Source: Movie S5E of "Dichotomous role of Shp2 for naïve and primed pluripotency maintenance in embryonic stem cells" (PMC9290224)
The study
The authors deplete Shp2 or block it with an allosteric inhibitor (iShp2, RMC-4550) in cultured mouse embryonic stem cells, and test what it does in the naïve and primed pluripotent states.

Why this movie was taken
It belongs to a set of five filming one dual-reporter line (Oct4-ΔPE-GFP/ΔDE-RFP) in different media. GFP (green) reports Oct4 distal enhancer activity, linked to the naïve state; RFP (red) reports proximal enhancer activity, linked to the primed state. The line is normally kept in LIF only, as intermediate cells with both colours. Here the medium is bFGF/Activin, used for primed cells, plus iShp2; a companion movie lacks the inhibitor. Single panel, live fluorescence, green and red overlaid. Images are 1 h apart; the printed clock runs from 0 to 47 h in the usable frames. Scale bar 500 µm. The inhibitor dose for this movie is not stated (5 µM elsewhere in the paper).

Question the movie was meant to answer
How do the green and red signals and the growth of the cells change over time in bFGF/Activin medium with the Shp2 inhibitor?

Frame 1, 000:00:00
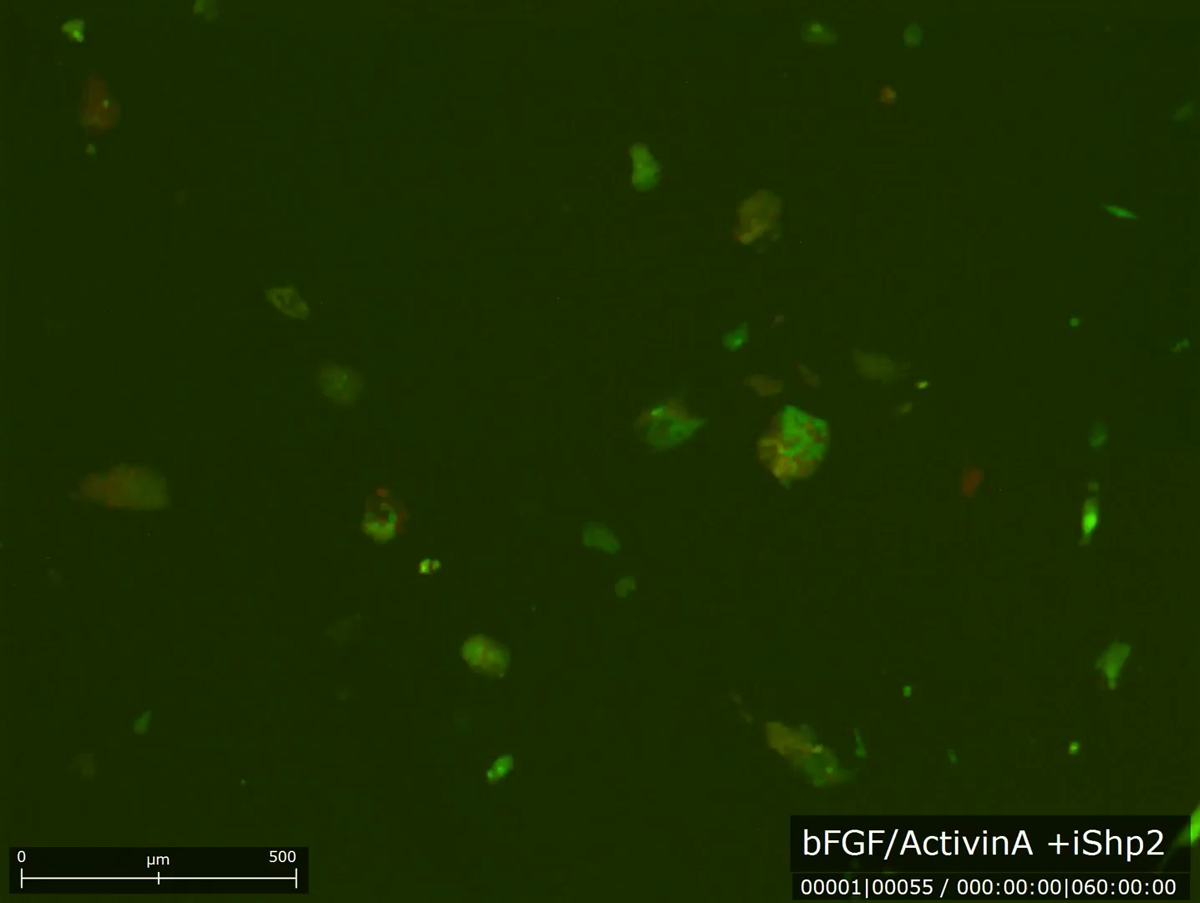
These mouse embryonic stem cells report which enhancer drives Oct4: GFP comes from a construct lacking the proximal enhancer, so it follows distal, naïve-type activity, and RFP from one lacking the distal enhancer, so it follows proximal, primed-type activity. From other work, bFGF receptors recruit Shp2 through adaptors to activate Ras and ERK, which pushes cells out of the naïve state, while Activin acts separately through SMAD2/3 to support primed pluripotency. RMC-4550 holds Shp2 in its closed, inactive form, so the experiment asks whether cells given primed-state signals can still change enhancer use, and keep growing, when the FGF branch is weakened.

The cells now sit as sparse single cells and small, separate colonies, most under about 150 µm across, with ample free space to expand. Their enhancer state is mixed: many colonies carry both reporters, some small groups are mainly GFP-positive, and a few are mainly RFP-positive. The largest compact colony is itself a mosaic, with GFP-rich cells on one side and cells carrying both signals on the other. This fits the intermediate starting population and probably reflects its history in LIF, because fluorescent proteins can outlast a change in enhancer activity by hours. One frame cannot yet show an inhibitor effect.

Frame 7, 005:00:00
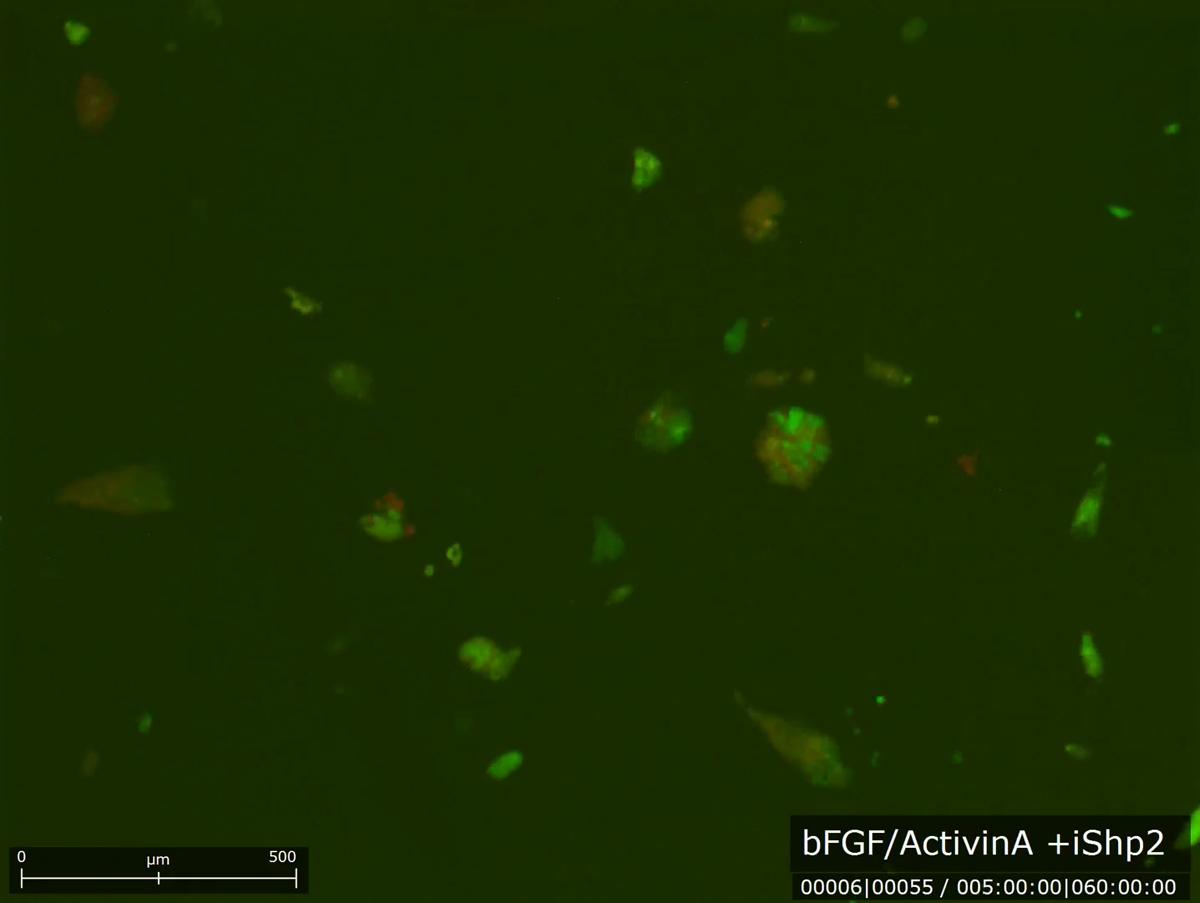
Over these five hours the cells mainly reshape and rearrange, with no population-wide switch in enhancer use and little net expansion. Two colonies carrying both reporters draw out into tapered forms, which suggests active adhesion and traction on the substrate. The largest colony stays compact and rounds up slightly, while its GFP-rich cells become more interspersed with the RFP-containing cells, probably because cells shift past one another rather than because enhancers switch.

One intensely GFP-positive cell rounds up within the first two hours, and an elongated GFP-positive group occupies its place afterward. Mitotic rounding followed by respreading would fit, but division is not resolved. Beside the lower tapered colony, a thin GFP-positive cell gives way to small separate dots, probably fragments of a dying cell.

Both reporters brighten a little across the field: total RFP rises by about a fifth and total GFP by about a tenth, while the cells cover about 9% more ground. The proximal enhancer is therefore still working in cells under the inhibitor, or reporter made earlier is still maturing. Persistent GFP does not show blocked priming either: five hours is short relative to a typical embryonic stem cell cycle, and existing reporter protein may linger.

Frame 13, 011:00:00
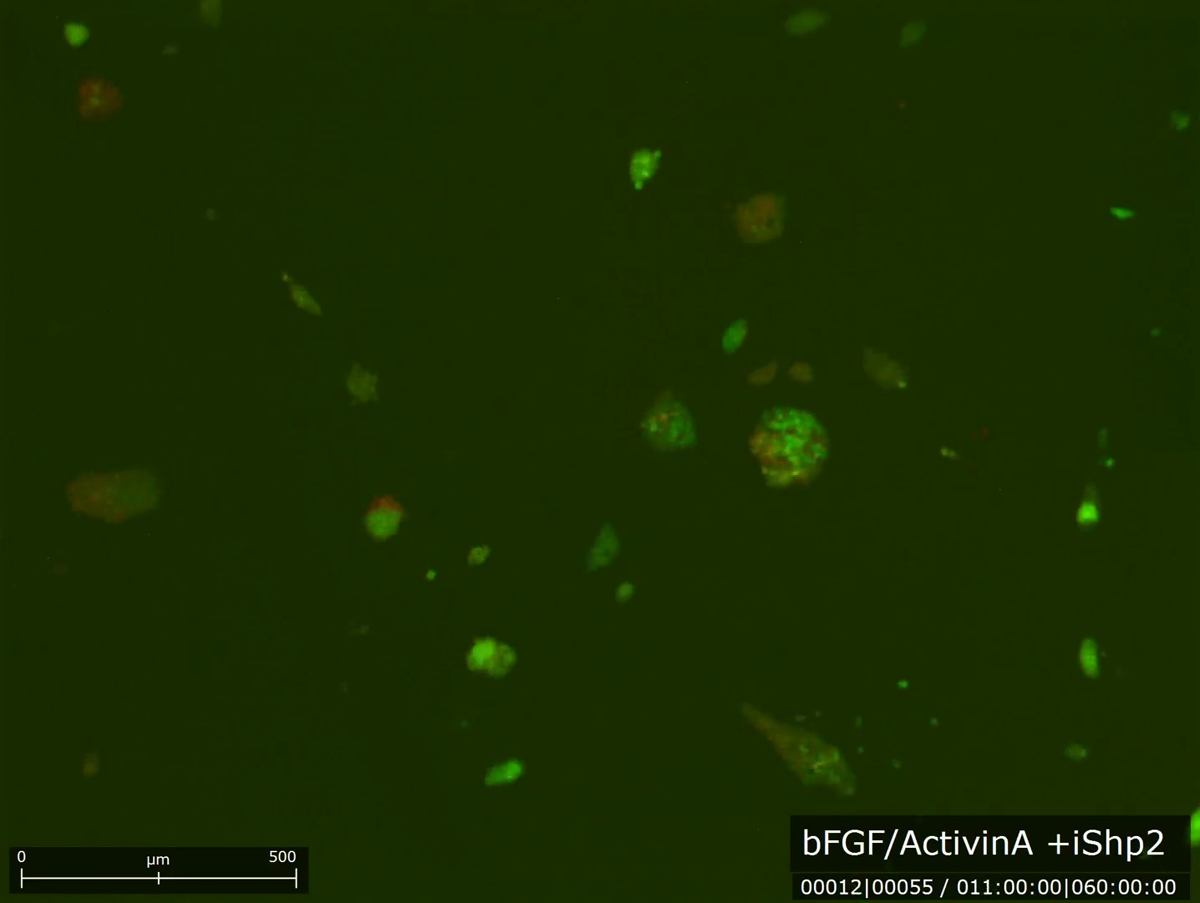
The cells now hold their ground rather than expand: the area they cover stays almost unchanged, and their enhancer state shows no population-wide shift toward RFP. Several colonies tighten. The small colony with an RFP-rich cap gathers its loose cells into a compact body, keeping the RFP-rich and GFP-rich cells apart. Another colony below it withdraws its side extension, and the larger tapered colony loses its pointed end while the lower one stays drawn out. Cell-cell adhesion and cortical tension probably now outweigh spreading in these colonies. In the largest colony, GFP-rich patches break into a finer mosaic, consistent with continued cell mixing.

The first cell losses also appear. The upper GFP-rich colony contracts, turns granular and releases a bright body by about 9 h, as a colony expelling dying cells would. An isolated RFP-positive cell shrinks between 5 and 7 h, and its compact remnant fades by 10–11 h; shrinkage before fading fits death better than enhancer silencing. Small GFP-positive fragments persist beside the lower tapered colony.

Embryonic stem cells often divide every 10–15 h, so the unchanged covered area hints at slow growth or offsetting loss. Compaction could hide some division, and attributing this to Shp2 inhibition needs comparison with inhibitor-free cells.

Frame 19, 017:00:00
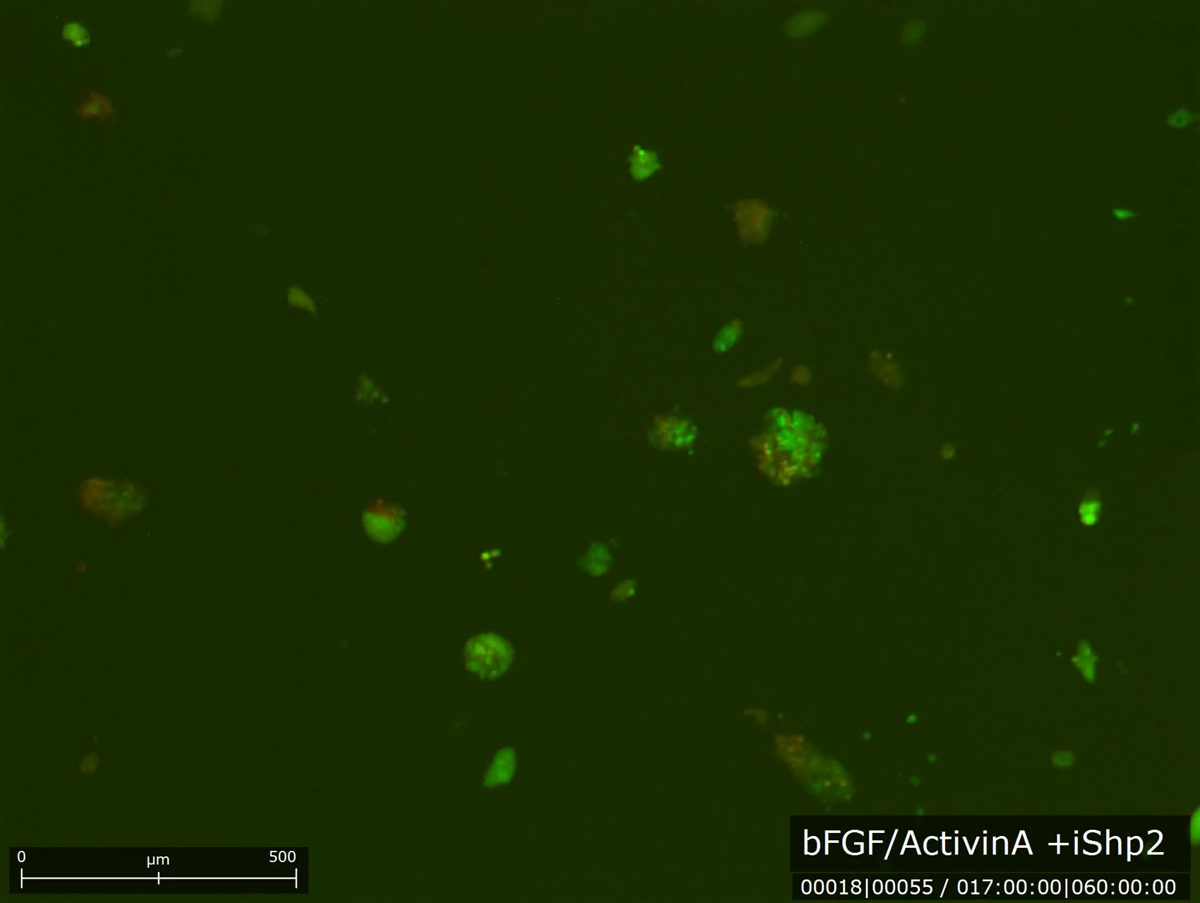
The culture is now losing cells faster than it gains them, and the loss falls first on RFP: total RFP drops by nearly a fifth while total GFP holds. A small group carrying both reporters breaks into bright, compact dots between about 13 and 17 h, which fits apoptotic fragmentation. The colony beside the largest one shrinks by about a third and turns granular. The big RFP-rich colony far to its left contracts by about 40%, and the nearly GFP-free colony near the upper left corner halves.

The lower tapered colony thins at its tail, which separates by 17 h and leaves a faint remnant, so traction or death has broken the cell-cell link.

Not all cells are failing. The colony that withdrew its side extension rounds into a disc about a fifth larger than at 11 h, and the lowest GFP-rich colony also enlarges by about a fifth, so some growth or spreading continues. A cell group carrying both reporters beside the largest colony stretches out. The largest colony barely changes size, though its edge roughens and it loses about a fifth of its RFP. Weak FGF-ERK survival signalling is plausible, but LIF withdrawal or sparse plating could contribute.

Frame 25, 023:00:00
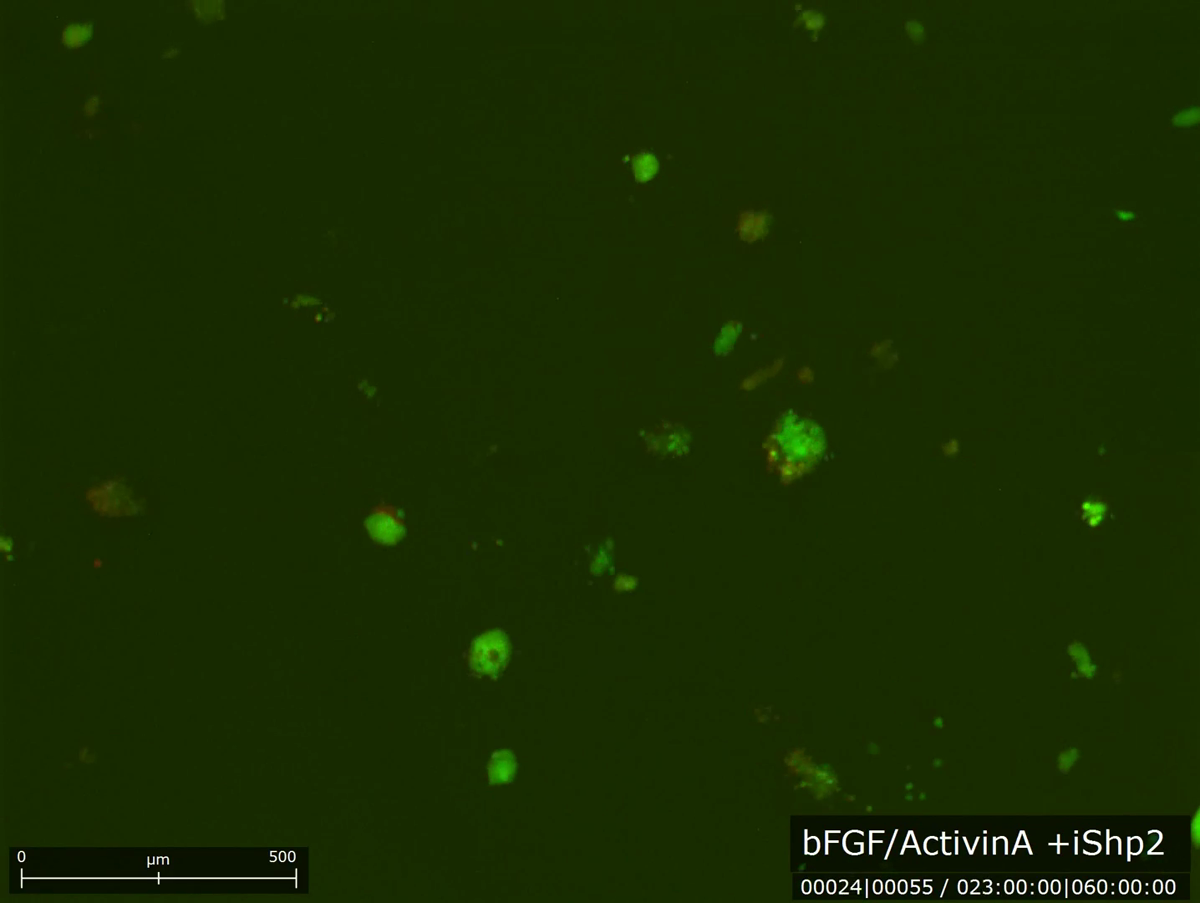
Cell death now spreads through whole colonies, and it removes the proximal-enhancer users most: total RFP falls by about 40% in six hours while total GFP barely changes. The lower tapered colony collapses into a ragged remnant with scattered dots, the colony beside the largest one dwindles to sparse specks, and a spindle-shaped cell group breaks into beads at about 20–23 h. The earlier bright apoptotic-looking cluster disperses almost completely.

The RFP-rich colony near the upper left corner shrinks to a small dim remnant, the largest colony sheds much of its mixed-signal side, leaving a smaller GFP-rich mass, and the RFP-rich cap thins over its GFP-rich neighbours. Cells already using the proximal enhancer may depend more on FGF-ERK survival signalling, although some GFP-rich groups also fragment. In other work, primed cells have a low threshold for apoptosis in general [PMC4197944], which would give the same pattern.

Total GFP holds because compact survivors gain it. In the round colony and in the body under the RFP-rich cap, summed GFP rises by about a quarter to a third with no larger footprint, so tightening alone does not explain the gain; added layers of cells or more reporter per cell could. The round colony also shows GFP-poor patches that merge into one centre by 22–23 h, which could be a cavity, dying cells or enclosed RFP-containing cells; this view cannot separate them.

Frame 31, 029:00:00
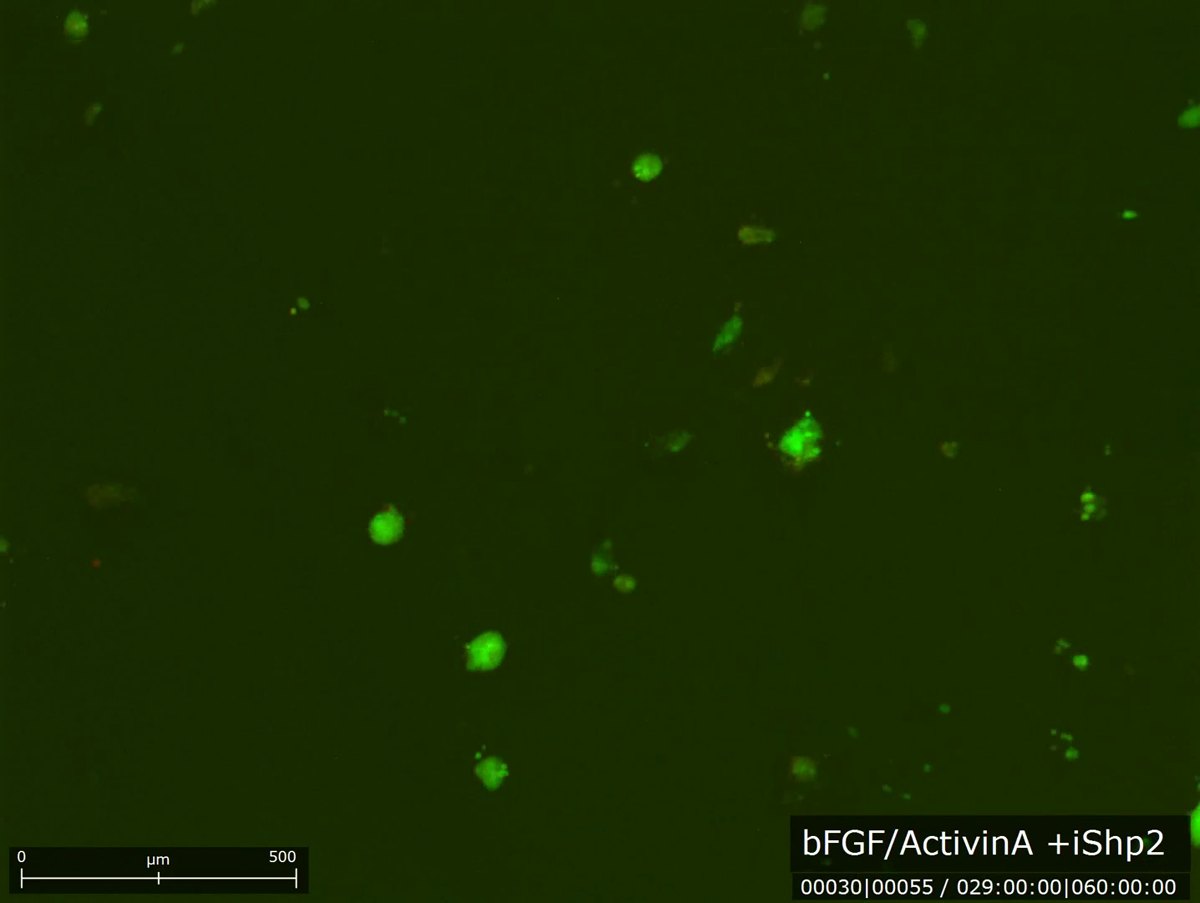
Cell loss now reaches the GFP-rich colonies as well, so using the distal enhancer does not guarantee survival here. The two small GFP-rich groups below the bright cluster break into separate dots by 29 h, and the lowest smooth colony carries a bright bud from about 24 h and sheds several blebs by 29 h, consistent with apoptosis.

RFP-containing cells keep disappearing. The largest colony loses most of its remaining mixed-signal side, its GFP-rich core becomes ragged, and the RFP-rich cap shrinks to a trace. The big RFP-rich colony fades without obvious fragments, so dying cells may be leaking reporter, though declining expression is possible. The cells now cover about half the ground they started on.

Against this loss, the body beneath the RFP-rich cap goes on gaining GFP in total and not only in brightness, while its footprint shrinks slightly. Compaction would concentrate the signal without adding to it, so these cells probably carry more reporter or have multiplied in layers.

The round colony's GFP-poor centre closes by about 25 h, and small dim bodies lie at its lower edge at 24–27 h. That argues against a stable lumen and fits expulsion of dying cells. Some cells still adhere and move: two groups above the largest colony elongate, yet no colony clearly expands.

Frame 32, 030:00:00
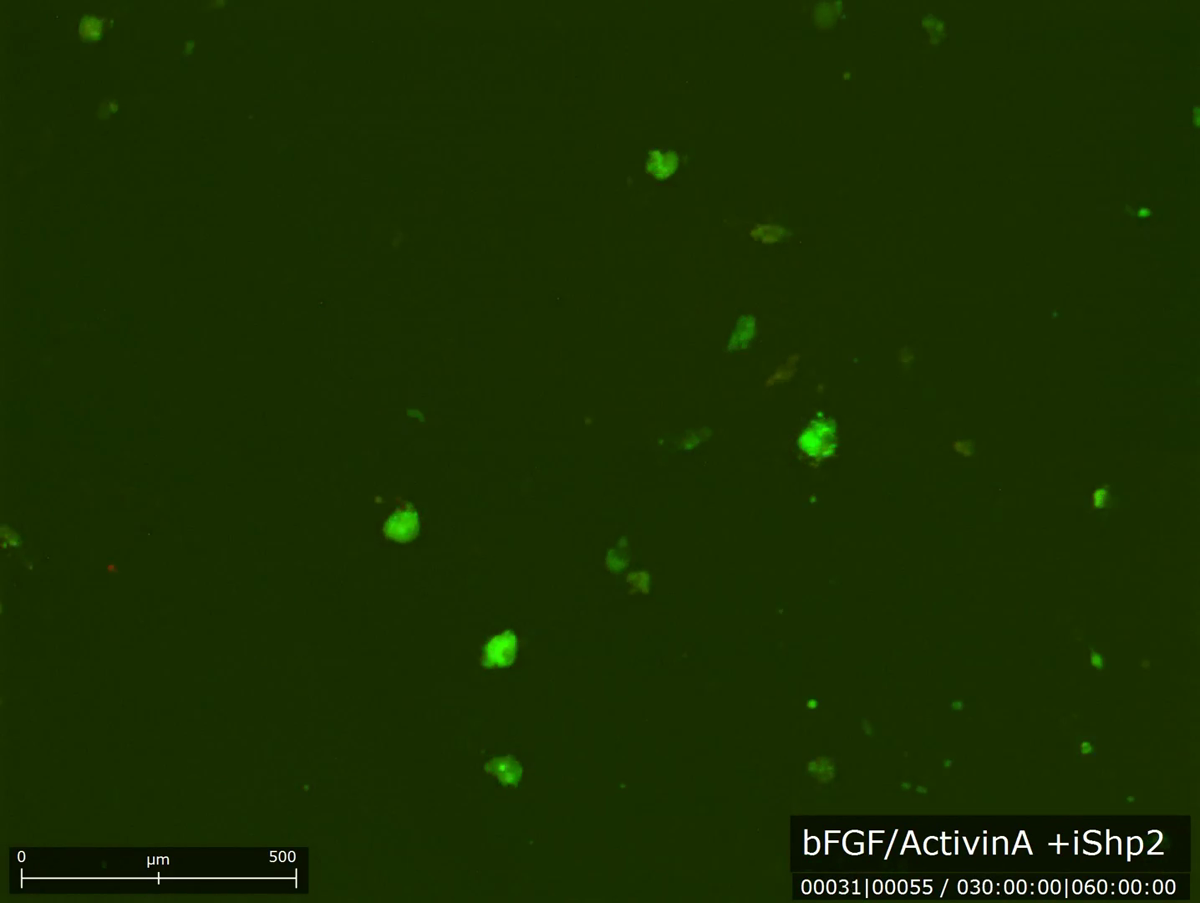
The culture abruptly sheds its loosely attached dead material, exposing which cells still adhere. The last remnant of the beaded spindle-shaped group, most beads around the dying groups at the right and the blebs beside the lowest colony vanish together within this hour, while new isolated dots appear elsewhere. The whole field also jumps about 28 µm and its background rises. The companion cultures without the inhibitor make the same jump at the same hour, so shared handling, probably a medium change, dislodged the debris, and this burst should not be read as a sudden wave of apoptosis.

The faded RFP-rich colony is also gone. That makes a weakly attached, dying remnant likelier than a living colony that had silenced its reporter.

The remaining GFP-rich colonies hold on, but several look less intact: the upper one becomes lobed, and the largest colony loses more mixed-signal cells at its edge. A rounded cell group carrying both reporters turns angular, perhaps respreading. RFP looks weaker in several survivors, but it also drops at this step without the inhibitor, so part of the fall probably comes from the handling and cannot be read as enhancer silencing.

